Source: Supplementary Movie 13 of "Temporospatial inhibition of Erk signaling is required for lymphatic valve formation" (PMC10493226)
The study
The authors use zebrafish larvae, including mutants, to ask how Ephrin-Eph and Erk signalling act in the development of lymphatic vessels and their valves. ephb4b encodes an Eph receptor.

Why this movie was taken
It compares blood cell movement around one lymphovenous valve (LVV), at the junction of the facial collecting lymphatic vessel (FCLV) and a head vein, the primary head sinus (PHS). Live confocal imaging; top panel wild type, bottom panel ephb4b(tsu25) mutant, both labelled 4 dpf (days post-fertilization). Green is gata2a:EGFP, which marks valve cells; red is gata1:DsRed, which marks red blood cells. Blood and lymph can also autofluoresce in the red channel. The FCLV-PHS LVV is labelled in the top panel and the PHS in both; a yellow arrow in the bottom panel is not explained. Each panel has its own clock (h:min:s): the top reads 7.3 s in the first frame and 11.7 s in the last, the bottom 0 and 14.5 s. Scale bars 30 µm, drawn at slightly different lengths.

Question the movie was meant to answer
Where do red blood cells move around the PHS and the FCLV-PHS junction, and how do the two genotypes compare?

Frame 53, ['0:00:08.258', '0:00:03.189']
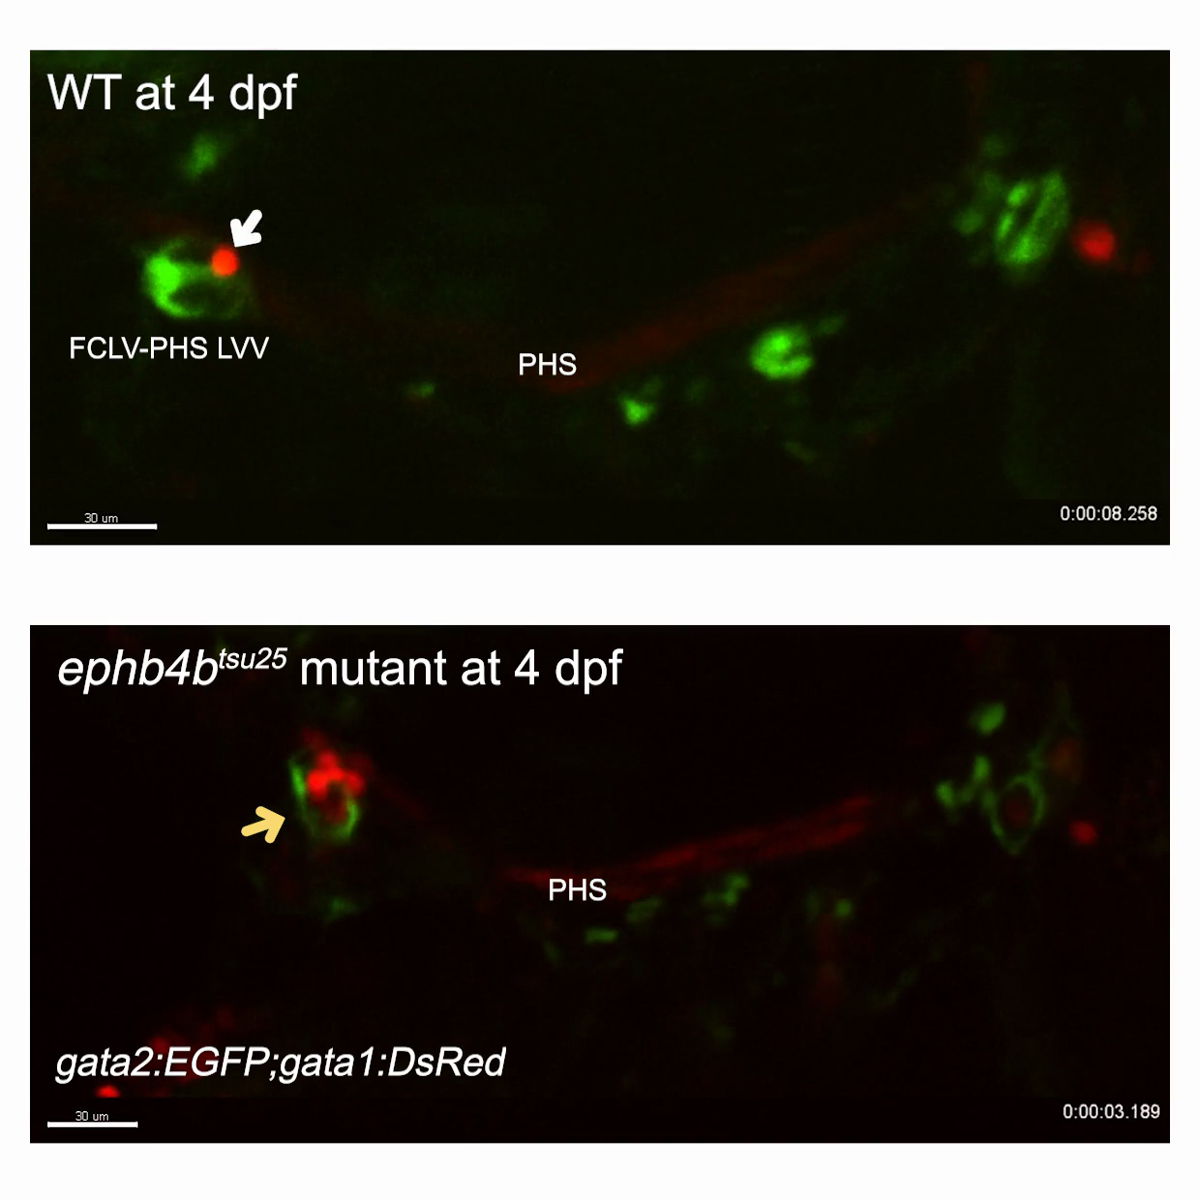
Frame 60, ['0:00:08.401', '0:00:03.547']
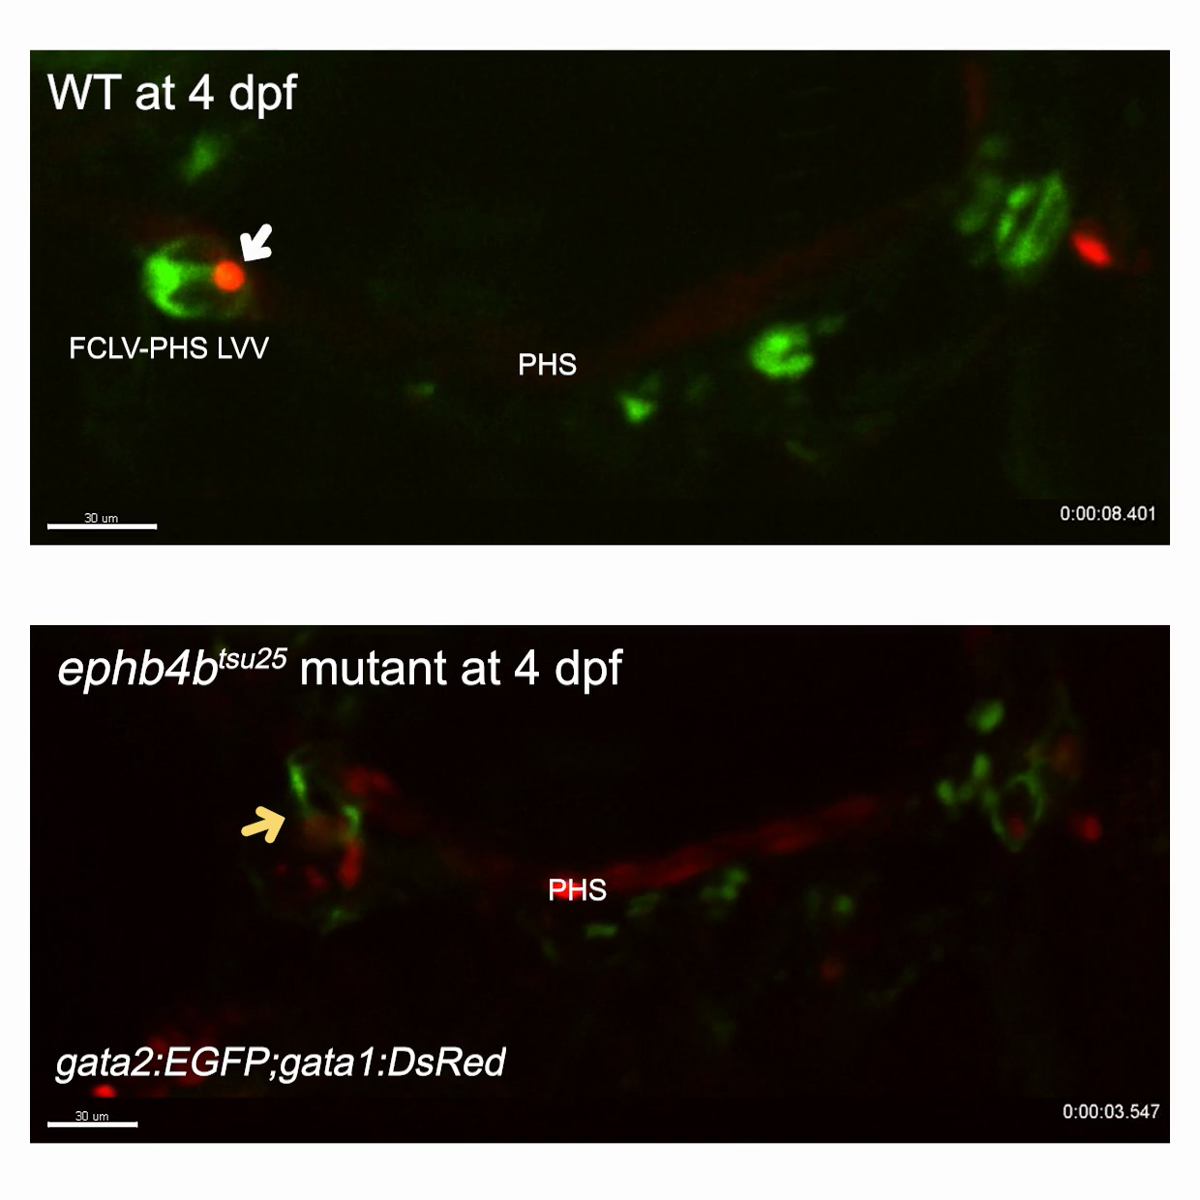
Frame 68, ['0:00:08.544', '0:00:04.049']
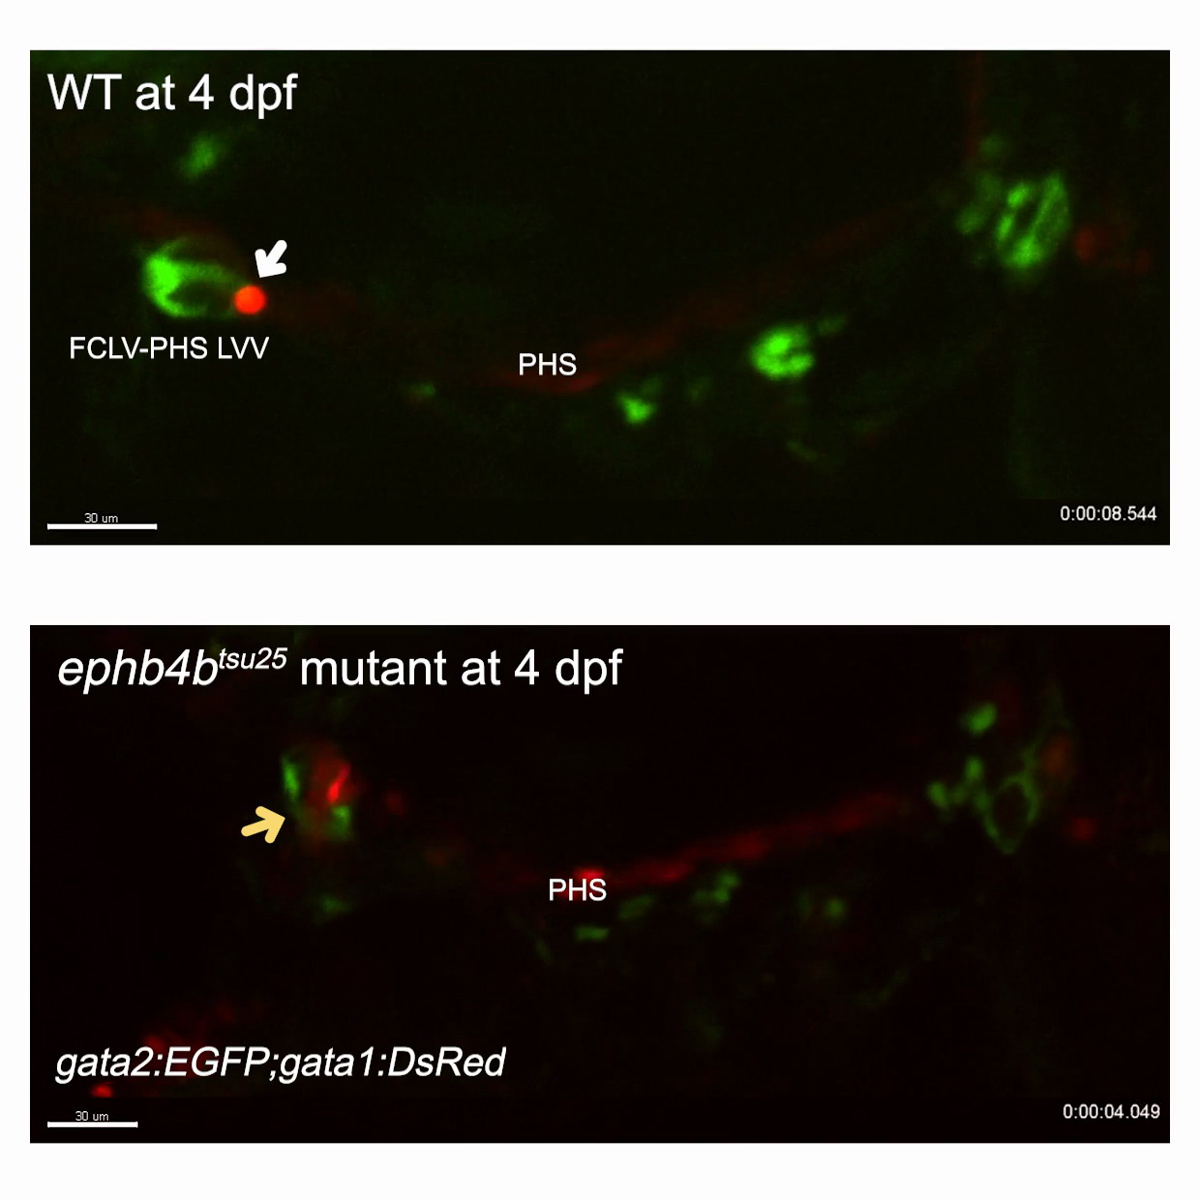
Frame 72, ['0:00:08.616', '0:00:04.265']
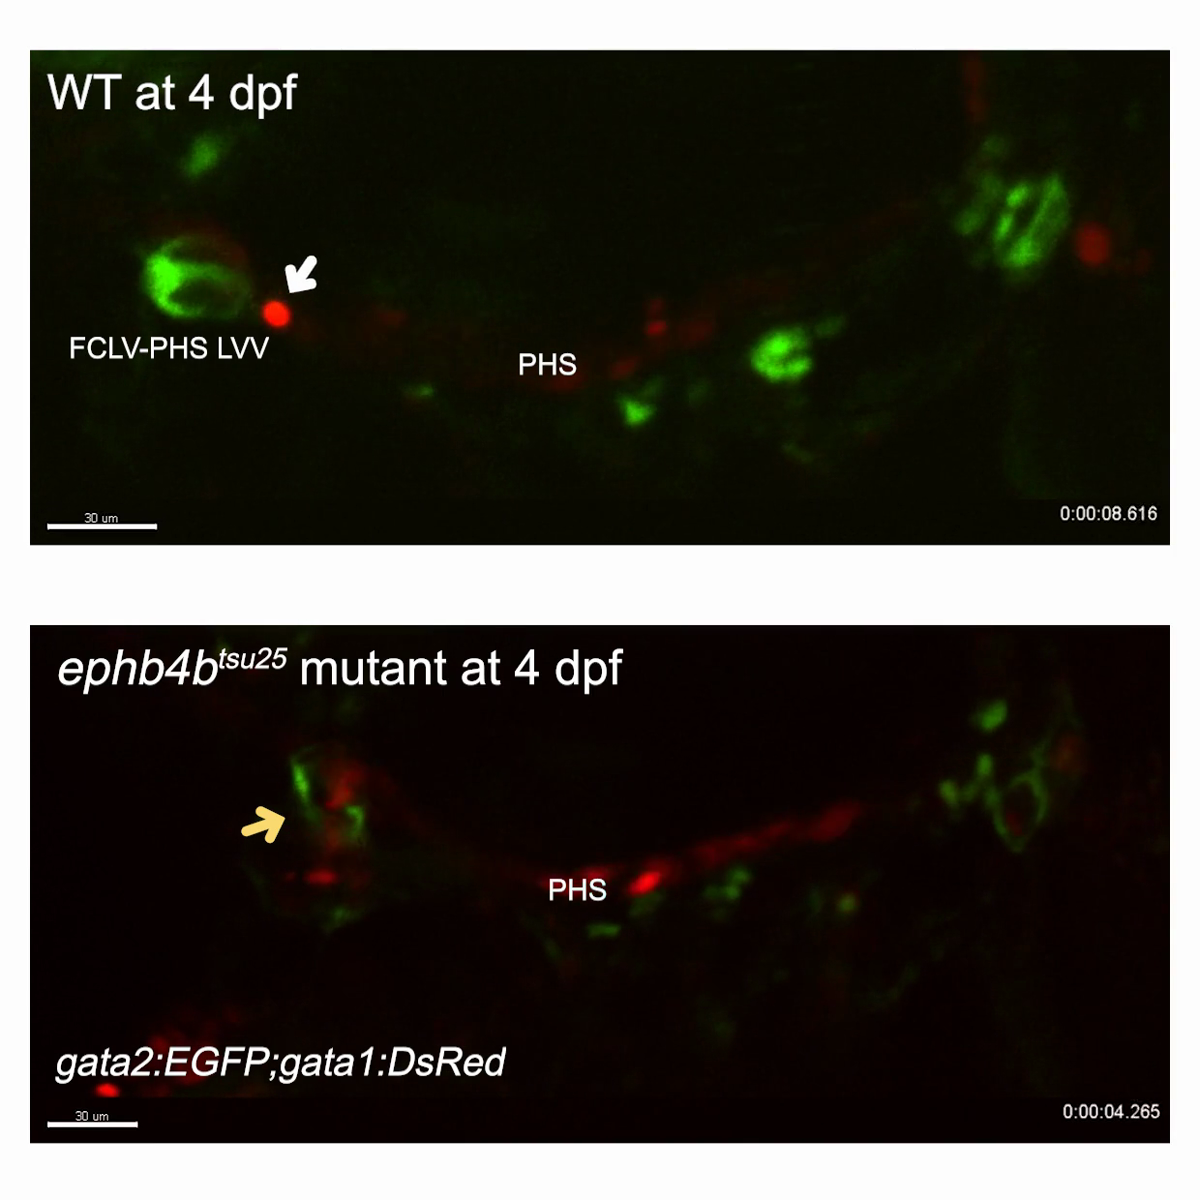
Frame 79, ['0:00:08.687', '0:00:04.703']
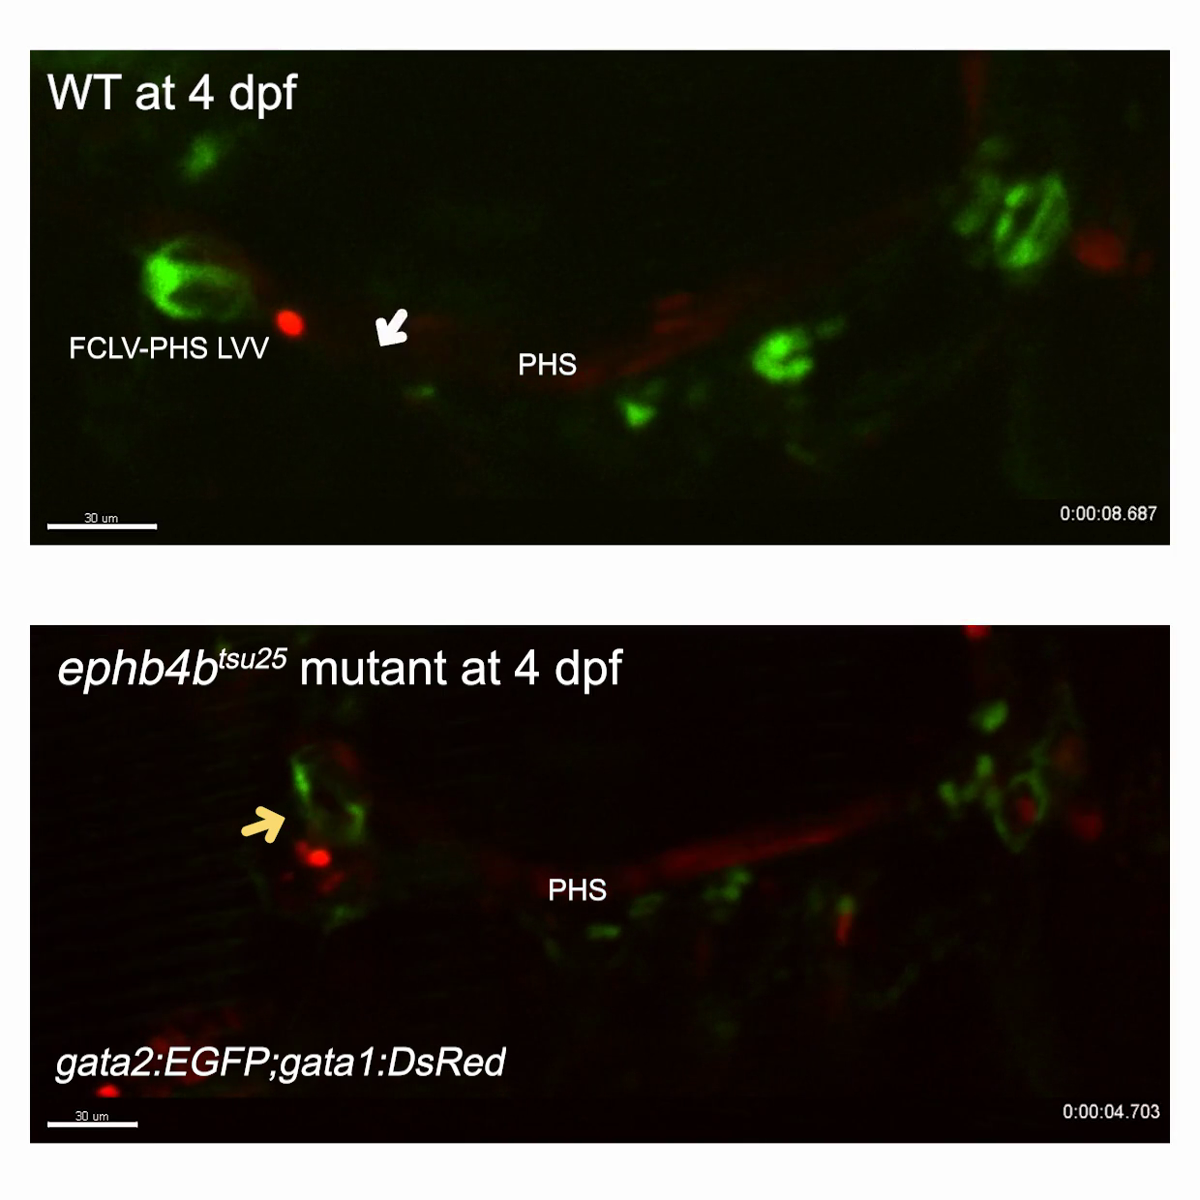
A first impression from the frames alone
Reflux comes in brief local events, as if the pocket is squeezed and then refills from the vein. Seen: at isolated time points (3.19, 4.92, 8.17, 9.98, 11.20 s) the faint EGFP outline of the pocket jerks 2-4 µm toward the valve, and the pocket dims. In several of these the hollow between the strips fills with DsRed. One or two time points later the pocket again holds red cells, sometimes in new places. In the clearest cases the far EGFP ring hardly moves. Intervals between events are irregular, and PHS blood passes through several pulses without exchange. Established: lymph in the zebrafish face depends on nearby muscle and skeletal movement (PMC9299638). Inference: compression may eject pocket contents toward the vein, and recoil may suck venous blood back through slack leaflets. The defect would then be suction reflux, not pressure-driven leakage at each heartbeat. The main alternative is the pocket tipping out of the imaging plane.

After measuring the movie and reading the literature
Twitches reshuffle blood in a leaky lymph pocket
In one zebrafish mutant with a faulty valve between a vein and a facial lymph vessel, the red cells in the lymph pocket stay almost still while vein flow goes on and change arrangement across 11 of 12 brief movements of the pocket wall; the movie does not show that the pocket empties, that suction refills it, or what causes the movement.

The facial collecting lymphatic vessel empties into a head vein through a lymphovenous valve. In the ephb4b mutant the valve is slack and red cells lie in the lymph pocket behind it. The first reader saw brief jerks and proposed that the pocket is squeezed empty and refilled by suction. The tests that this needs (volume, pressure, paralysis, more larvae) cannot be made from this movie.

The jerks are real. The mutant panel has 200 unique time points 72 ms apart. Early jerks mostly move the whole field. Eight later ones are largely local: the pocket's lower ring moves 0.6-2.4 um toward the valve while the left strip and distant cells hardly move. The claimed 2-4 um is too large. The pocket dims and the hollow tends to redden, weakly.

The firmest result is about timing. With the ring at rest before and after, the cell pattern changes across 11 of 12 spans that include motion, but in 3 of 92 adjacent rest pairs. Other thresholds give 10 of 15 to 10 of 10, a circular shift gives p=0.008, and the early part gives 7 of 7 against 1 of 10. Using the left wall as marker weakens it: 11 of 109 rest pairs also change. Small shifts of distant cells accompany some late changes, so the motion is not purely local. After the last jerk the contents stay nearly fixed for 3.3 s while vein blood flows, though the pocket may by then be full.

Eject and refill is not supported. In 8 of 8 events matching cells are back one time point later within 0.4-2.6 um, so dimming is largely displacement or loss of focus. Net red rose in 4 and fell in 8 of 12 spans. Some cells do enter, seen as streaks (frames 73-74, 94, 124), but not only after large jerks. Sloshing of cells already inside remains a serious rival.

Wild-type Movie 3 shows the same valve parting in isolated, irregular frames. That the mutant events are the same openings is inference: different fish and age, no blood label.

The paper reports entry and shows one in Fig. 6m; Figs 1 and 8 add no timing. PMC9299638 speculates that jaw and gill movements drive this lymph forward. What is left as new is the link, counted in one larva, between movement and change of pocket content. Its cause, and any exchange with the vein that it gates, are untested.

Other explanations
1. Jerks only slosh cells already inside. Supported by net red up in 4, down in 8 of 12 spans; against, the streaks and new cells. About 35%.
2. Pocket moves out of the imaging plane. For: cells return near the same spot in 8 of 8 events, so it probably explains much of the dimming (about 50%). Against as the whole story: bright ring pixels keep intensity while shifting, left strip stays sharp, and patterns differ afterwards at rest. About 10% as full explanation.
3. Suction on recoil. Fits frames 93 to 94, a whole-field jerk; no pressure or volume; net red against it. About 15%.
4. Leak at each heartbeat. Against: near-fixed contents for 1.7 and 3.3 s with PHS flow, no relation to PHS red (rho -0.03), no phase lock (R 0.14, n=8; R 0.13, n=21). The phase test is weak: the 1.1-1.7 Hz rhythm is poorly defined and tissue suggests about 2.15 Hz. About 5%.
5. Whole-field drift or repeated frames: explains many early jerks, not most of the late motion, though small far shifts do accompany some late change.

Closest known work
Nearest opened: PMC9299638. Same: speculates that jaw or gill movements compress the facial lymphatic vessel and drive lymph into the FCLV, with valves preventing backflow; perfusion block depended on anaesthetic. Different: forward flow, no blood reflux timed to movement. Left as new: the count linking pocket content change to movement in one ephb4b larva.
PMC10493226 (source, passages and figures opened): same entry of cells; no timing.
PMC5608746 (passages opened): suction after intrinsic contraction, upstream filling, working valves.
PMC10915029, PMC8492339, PMC4403310 (search openings only): lymphatic valve function, EPHB4 venous valve loss with reflux, EphB4 in lymphatic valves; no movement-timed reflux in the openings shown.

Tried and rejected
Dimming as emptying: rejected, matching cells return in 8 of 8 events. Refill: net red up in 4, down in 8 of 12 spans. An earlier pattern-change test (t-2 against t+2, rho 0.51, p=0.009; 44 of 51 changes near motion, 40% expected) is inflated by event frames and was replaced by rest-only tests. At a 0.5 px threshold 5 of 15 spans show no change. The motion measure was chosen after viewing, so p values are descriptive. Wild-type panel has 62 time points; small valve shifts partly go with distant shifts. First crop of Movie 3 missed the valve, redone. Movie 14 gave no usable test. Supplement pictures could not be opened.

